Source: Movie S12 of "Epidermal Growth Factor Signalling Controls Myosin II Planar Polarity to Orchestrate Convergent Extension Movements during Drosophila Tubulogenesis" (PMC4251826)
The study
The authors film the embryonic renal tubules, single-layered epithelial tubes, during the stages when they change shape, and use genetics, laser ablation and live imaging to test what EGF signalling and the motor protein Myosin II do in this process.

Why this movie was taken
It is the EGF-signalling-reduced condition, to be compared with a control movie made with the same markers. A living stage 14 embryo expresses a dominant negative EGF receptor (EGFR-DN) and the membrane marker GAP43::GFP under the ctB-Gal4 driver, used for tubule cells; Myosin II is labelled with Sqh::mCherry (tagged light chain, own promoter, so not limited to the tubule). Left panel: membrane. Middle: Myosin II. Right: merge, membrane magenta, Myosin II green. The view is of an anterior tubule, embryo anterior to the left, dorsal at the top; the methods describe imaging the basal-most 2–4 µm of cells. 51 frames, about 10 s apart by the printed clock (00:00 to 08:20 min). Scale bar 5 µm.

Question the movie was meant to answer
Where is Myosin II in tubule cells when EGF receptor signalling is reduced, does its distribution change over time, and do the cell outlines change?

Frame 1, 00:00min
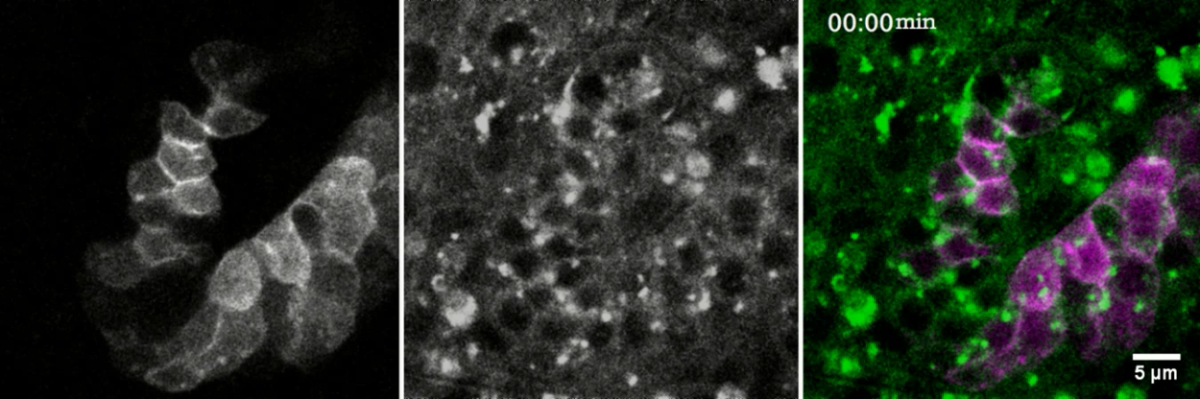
The embryonic renal tubule is a single-layered epithelial tube, its basal cell surfaces facing the surrounding tissue and its apical surfaces facing the lumen. During these stages the tube normally narrows and lengthens as its cells change neighbours. The tip-cell lineage at the tubule's distal end secretes the EGF ligand Spitz [PMC3898071]; other work indicates that this EGF orients the rearrangement, and that pulses of Myosin II near the basal surface, biased to one side of each cell, supply the pulling force. Here the dominant negative receptor blunts the cells' response to EGF, so the test is whether Myosin II still assembles, where it does so, and whether cell outlines shorten with it.

At the start, GAP43::GFP shows part of the tubule as a thin chain of small cells, and another part as a broad arm of larger, closely packed cells; this partly reflects how the shallow optical plane cuts a curved tube. Within and between labelled cells, Myosin II appears as scattered spots and a few broader patches, the strongest in the chain lying beside the three-way junction of its middle cells, but no continuous crescent lines the same side of each cell. The rounded cell of the arm already carries compact Myosin spots. Many of the brightest patches and rounded bodies lie outside labelled cells, as expected for Sqh expressed throughout the embryo, and probably belong to neighbouring tissues. A single frame cannot show whether the tubule spots pulse or whether the cells are rearranging.

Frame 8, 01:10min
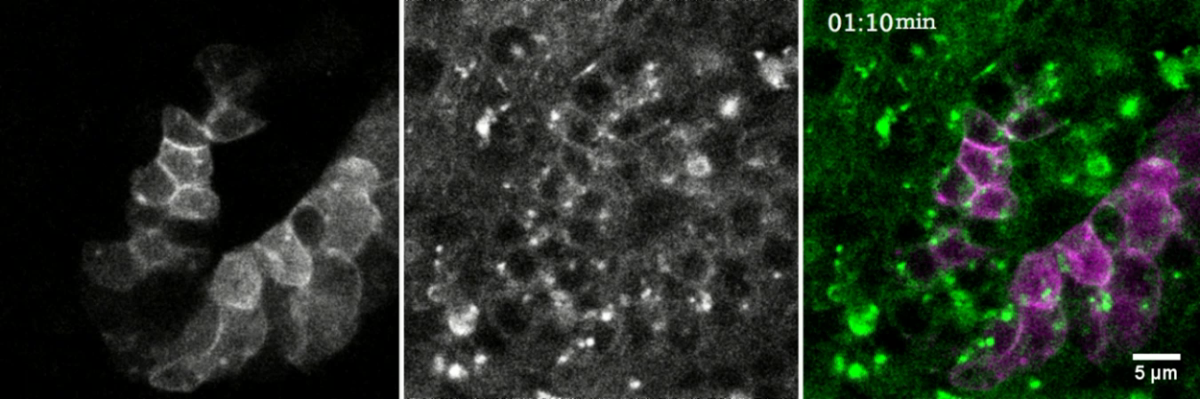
The tubule cells keep their neighbours over these 70 seconds, but the chain begins to adjust at its Y-shaped three-way junction. The contact between the two cells on the arm-facing side, one above and one below the junction, shortens slightly, from about 3.2 to 2.9 µm, while the short contact of the third cell with the lower one pivots to a steeper angle. This is too little to call a neighbour exchange. The larger cells of the broad arm stay packed as before.

The broad Myosin II patch beside this junction loses intensity steadily. Elsewhere in the chain, Myosin persists as small spots near membranes and corners, including a cluster along the arm-facing side of the cell above the junction and a compact focus at the outer end of the cell below. These spots flicker without merging into a broad basal crescent that builds and then disperses. So the motor can still assemble locally; with EGF reception reduced, it is probably not being gathered into a coordinated, polarised pull. Just over a minute is too short to exclude slower pulses.

The clearest Myosin changes lie outside labelled cells: a streak beside the chain fades and a thin filament appears beyond it. The Myosin pattern also becomes finer overall, so slight focal drift may contribute, and neither change should be read as tubule contraction.

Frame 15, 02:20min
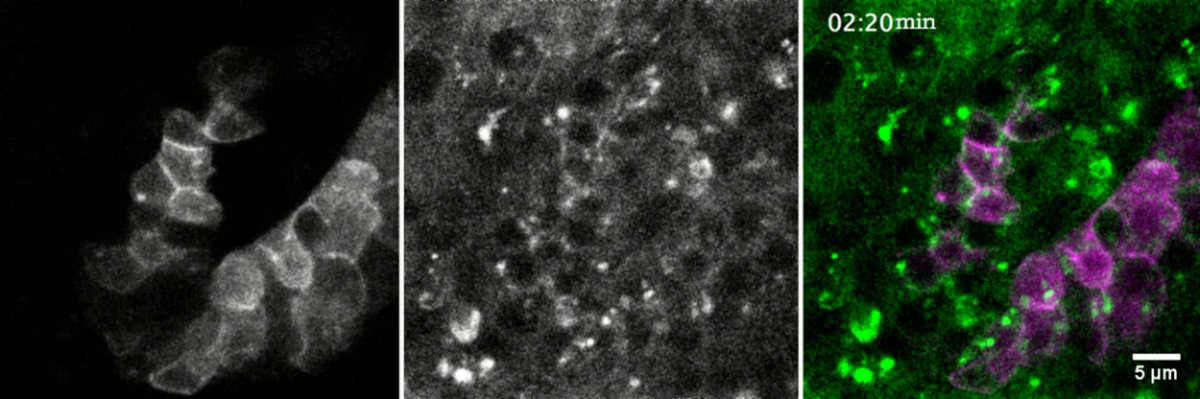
Over this second interval the chain cells still touch the same neighbours, but the contact between the cells above and below the Y-junction keeps shortening, from about 2.9 to 2.4 µm. A shallow notch opens at its outer end as the lower cell bulges towards the arm. A shrinking contact is how a neighbour exchange begins, yet the rounded basal ends of two cells would also appear to part if the shallow plane moved slightly, so the cause is open. The broad arm shows no rearrangement.

Myosin II thins out in two places: along the outer edge of the chain cell beside the junction, and in a patch on one side of the star-shaped cell below. At the same time a compact focus strengthens in the lower cell right beside the shortening contact, and the focus at that cell's outer end persists. Myosin is therefore redistributing from broad, weak patches into small foci. No crescent spans a cell side, and the foci sit at opposite ends of the lower cell. With EGF reception blunted, Myosin II probably still turns over at the cortex but lacks a consistent side on which to accumulate. Drift may add to the fading, and two minutes cannot rule out slow or infrequent pulses.

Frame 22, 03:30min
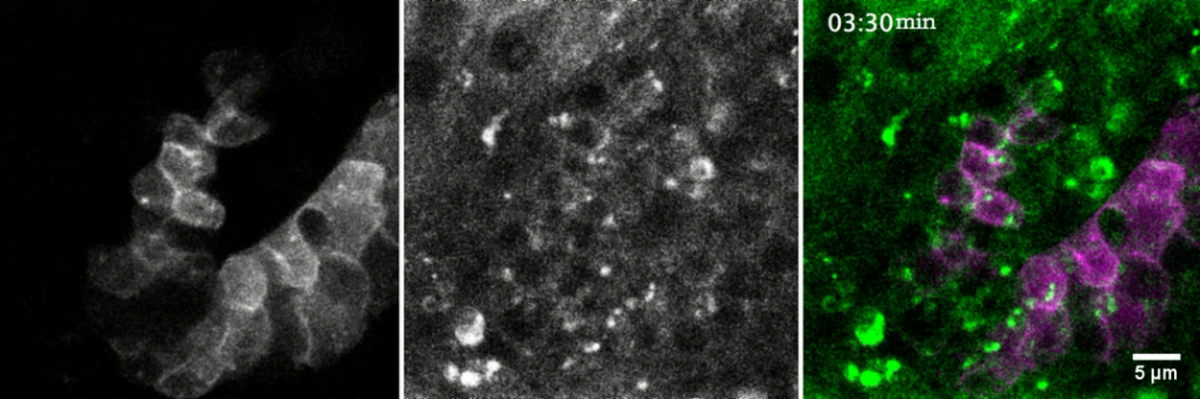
The contact between the cells above and below the Y-junction loses much of its length, falling from about 2.4 to 1.7 µm, roughly half its starting value, as a cleft opens between them from the arm-facing side. The base of the upper cell narrows towards the junction and the lower cell tilts. The cells still touch and no new neighbour enters the cleft, so this is at most an unfinished exchange. The membranes of these cells stay fairly sharp while the star-shaped cell's membrane blurs, so tissue tilt or a shallower section remains an alternative to true contact shrinkage.

Myosin II brightens locally while this happens. The lower cell's focus beside the shrinking contact is strongest from about 02:40 to 03:20 and starts to fade by 03:30, the nearest thing here to a small pulse; it may help to pull, but the coincidence alone cannot show that. The same cell keeps the focus at its outer end that it has carried from the start, and its upper neighbour develops a close pair of spots. In the faint cell at the chain's upper end, a string of Myosin along one margin thins to mainly one spot at the outer corner, without clear shrinkage of that cell. Foci at opposite ends would probably pull partly against each other, unlike a one-sided crescent. The bright contact across the top of the chain becomes less straight and weaker.

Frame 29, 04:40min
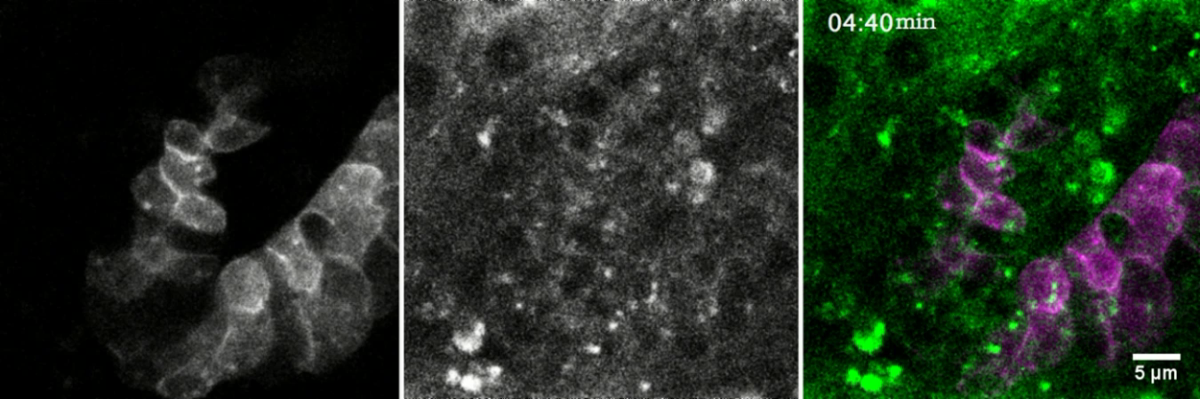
The contact between the cells above and below the Y-junction stops shortening and holds at about 1.7 µm, so the change stalls rather than going on to a neighbour exchange. The same cells remain in touch on either side of the open cleft.

Myosin II turns over unevenly at its longer-lived sites. In the cell below the junction, the focus beside the shortened contact falls to about half its peak, while the one at the outer end persists. In the cell above, one member of the close pair weakens moderately and the other, nearer the arm-facing end, hardly changes. The corner spot in the faint uppermost cell declines. The stalled contact and the loss of the nearby focus are compatible with a brief local pull that was not renewed, but this remains a guess. None of these cells shows a sustained inward pull on the side where Myosin had collected.

The contact across the top of the chain becomes sharp again and slightly more oblique, so its earlier weakening was not progressive loss. In the broad arm, the rounded cell keeps the Myosin spots it has carried from the start without contracting. Assemblies lasting minutes suggest that reduced EGF reception impairs Myosin's coordinated placement more than its ability to cluster, though that remains inference. Myosin in the tissue dorsal to the chain brightens meanwhile, so a changing focal plane, rather than bleaching alone, probably contributes.

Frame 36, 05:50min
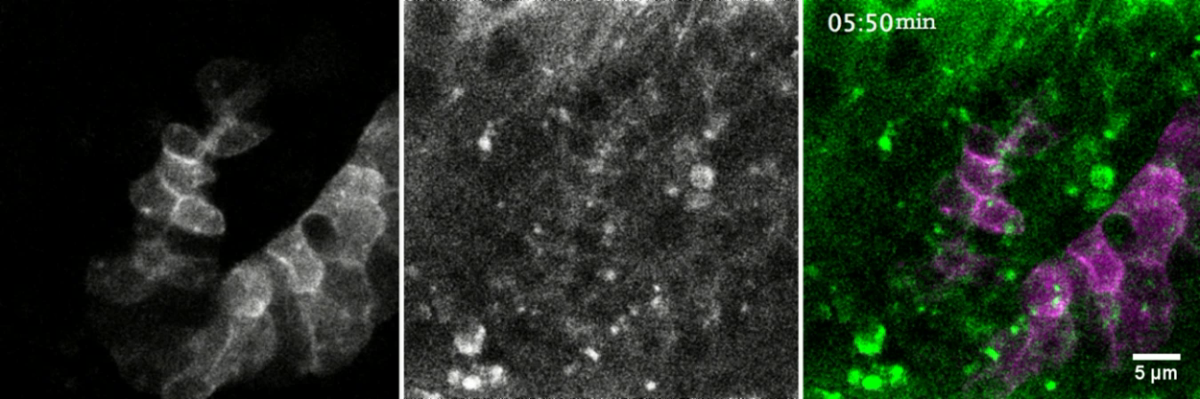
The tubule cells still hold their neighbours, and the shortened contact beside the Y-junction stays at about 1.8 µm, while Myosin II re-forms at a site where it had weakened. In the cell below the junction, the focus near the shortened contact becomes distinct again from about midway through the interval, while the focus at the outer end persists throughout. The earlier loss was therefore temporary, or partly a focus effect. The contact does not shorten further as this focus returns, which weakens the idea that the focus alone drives the shrinkage. With foci again near opposite ends, the cell probably experiences weak pulls that do not add up in one direction.

In the cell above, the inner spot of the pair fades further and blends with its partner, which stays in place just inside the arm-facing end. A separate spot strengthens at the corner where the chain meets the next cell, with faint signal along that narrow link. The bright contact beside this corner does not shrink, so this accumulation drives no visible neighbour exchange.

The broad arm's rounded cell keeps its Myosin spots without a clear contraction. Sharper outlines in the upper chain and oriented Myosin fibres emerging outside the tubule suggest slight focal drift.

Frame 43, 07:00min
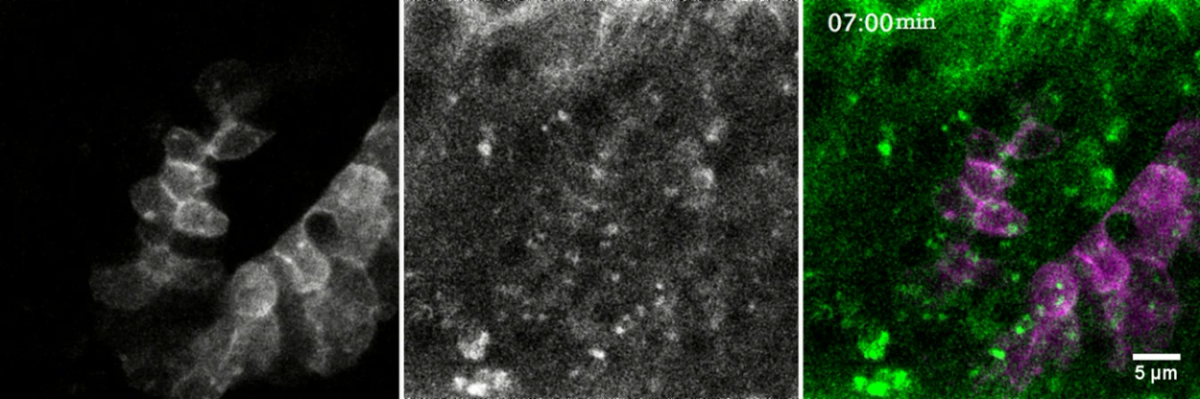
The tubule cells again keep their neighbours, and the shortened contact beside the Y-junction fluctuates around 2 µm without closing or clearly recovering. Myosin II stays at its established sites. In the cell above the junction, the cluster just inside the end facing the broad arm remains where one spot of the former pair lay, while the separate spot at the corner beside the narrow link flickers. That end does not draw inward. The cell below keeps its focus at the corresponding end, and its inner focus dips and returns.

These two neighbours therefore share a Myosin-rich, arm-facing side for minutes rather than for a moment. Reduced EGF reception does not abolish all local asymmetry; the dominant negative may leave some signalling, or the match may be chance. The clusters are compact spots rather than crescents lining a cell side, and they stay put instead of building and dispersing.

In the broad arm, the rounded cell's two main foci stay almost fixed, and its outline does not contract. Such compact, long-lived spots behave unlike a pulse, and are probably small stable clusters that exert little net pull.

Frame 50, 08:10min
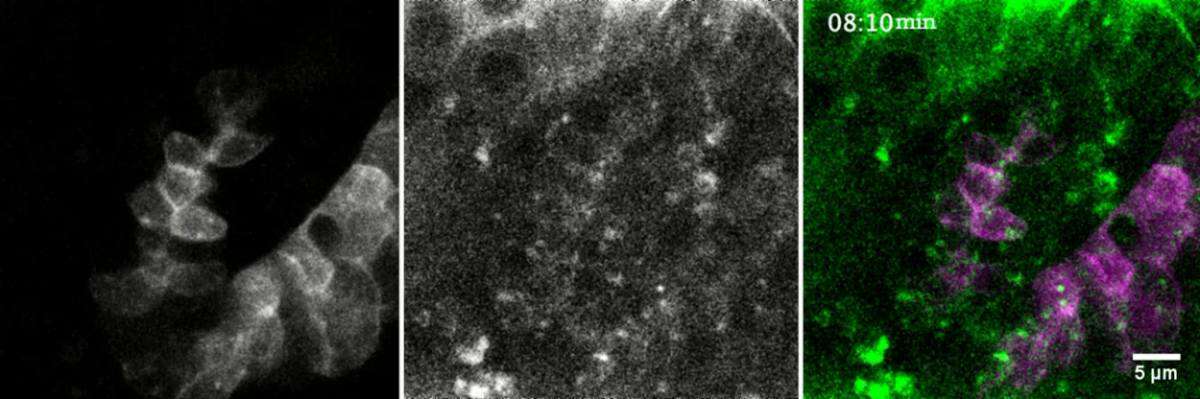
The tubule cells reach the end of this eight-minute record with the same neighbours in contact, though not with unchanged contacts: the one between the cells above and below the Y-junction is still little more than half its starting length, and the upper cell tapers towards the junction beside an open cleft. No exchange is completed. The cluster just inside the arm-facing end of the upper cell and the focus at the matching end of the lower cell both persist, flickering, so their shared Myosin-rich side is retained without either end drawing in.

In the broad arm, the rounded cell keeps its upper focus almost fixed while its lower cluster becomes less compact. GAP43::GFP brightens beside that cluster and the cell's lower outline blurs into its neighbour, but the cell does not clearly narrow, so membrane folding or slight focal change could explain this. The row of spots along the arm's outer margin also becomes less distinct.

Overall, reduced EGF reception leaves Myosin able to cluster, but probably without the directional cue needed to build crescents on a consistent side. In the matched control, Movie S11, crescents about 5 µm long line a cell side and come and go within about one and a half minutes, so eight minutes would be long enough to see such pulses. One embryo of each kind does not establish the difference.

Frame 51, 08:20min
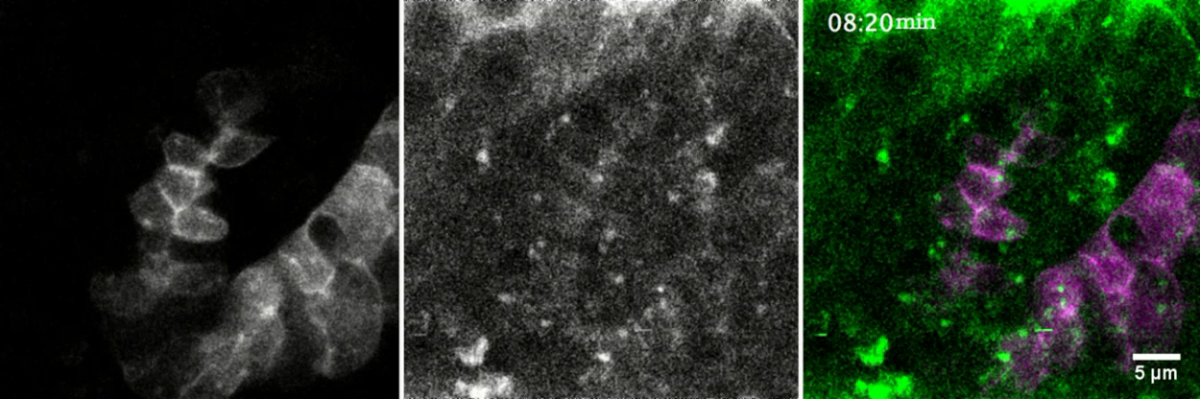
The tubule does not visibly change over this final 10 seconds: the chain cells keep their neighbours, and neither the contact across the top of the chain nor the already shortened one beside the Y-junction alters measurably. Myosin II stays in small local clusters. In the cell above the Y-junction, it remains in the cluster just inside the arm-facing end, with a separate spot at the corner beside the narrow link, and the cell below keeps the focus at its outer end, so the similar placement in these two cells lasts to the end.

Neither cell draws in beside its cluster. Myosin can therefore persist at the cortex when EGF reception is reduced, but here it probably exerts too little coordinated pull to complete a boundary change. Ten seconds adds little evidence about slower pulses, and the small intensity differences are within frame-to-frame flicker.

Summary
The renal tubule is an epithelial tube that normally lengthens and narrows as its cells exchange neighbours. Other work suggests that EGF from the distal tip orients basal Myosin II pulses that pull on one side of each cell. Here, EGFR-DN blunts that cue. At 00:00, Myosin II lies in scattered spots and broader patches, with no continuous crescent on a shared side. The patches thin, the one beside the chain's Y-junction steadily until about 04:30, while compact foci persist: one at the outer end of the lower chain cell from 00:00 to 08:20, another in the cell above from about 02:20 onward. The contact between these two cells shortens from about 3.2 to 1.7 µm by 03:30 as a cleft opens, then stalls near 2 µm. A nearby Myosin focus peaks around 03:00, fades by 04:00 and partly returns. The cells still touch at 08:20, so no exchange is completed. The chain also shifts about 2.4 µm ventrally while the arm slides about 2 µm, mainly posteriorly. Myosin still clusters and turns over, but probably without coordinated directional pull. Noise and focal drift limit this reading.

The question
The movie answers partly. With EGF reception reduced, Myosin II occupies small cortical spots and clusters, without a sustained crescent on one consistent side (00:00, 02:20, 04:40). Its distribution changes: broad patches disperse and some foci fade and return, whereas others hold for minutes. Most outlines bend or round slightly, but one chain contact roughly halves (compare 00:00, 02:20 and 03:30) without a neighbour exchange; true shrinkage and a shallower section through rounded cell ends cannot be separated here. In control Movie S11, crescents about 5 µm long build and disperse within about one and a half minutes, and recur; none like them appears in labelled cells here. That supports lost or weakened pulsing, but one embryo each, different views and relative brightness leave it unproved. Slow pulses, and activity outside this shallow plane, remain possible.

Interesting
First, a round, membrane-bordered area about 3 µm across in the broad arm excludes GAP43::GFP throughout. It could be a nucleus, a vacuole or a non-expressing cell. Stellate cells join the tubules from the mesoderm during stages 13 to 14, first at the inner face of the bend, but a tubule driver used in that study was expressed in them too [PMC2963794], so an unlabelled stellate cell would need to be newly arrived or low in expression. Confidence is low; a nuclear label, a stellate-cell marker and z-stacks would distinguish these.

Second, Myosin spots over the arm's rounded cell last from 00:00 to 08:20, far longer than a control crescent. They could be stable, weakly contractile clusters, or Sqh aggregates or vesicles at another depth. Persistence is fairly certain, function is not. Photobleaching recovery, with labels for phosphorylated Sqh, Myosin heavy chain and F-actin, would test this.

Third, GAP43::GFP brightness differs between cells. Some of this is optical, but in the control too some cells outlined by Myosin carry little GFP, so driver activity, and hence EGFR-DN dose, may vary. Residual signalling could explain why two chain neighbours keep Myosin foci at their arm-facing ends from about 02:20 onward. Confidence is low; staining for phosphorylated ERK, compared cell by cell with Myosin asymmetry, would test it.

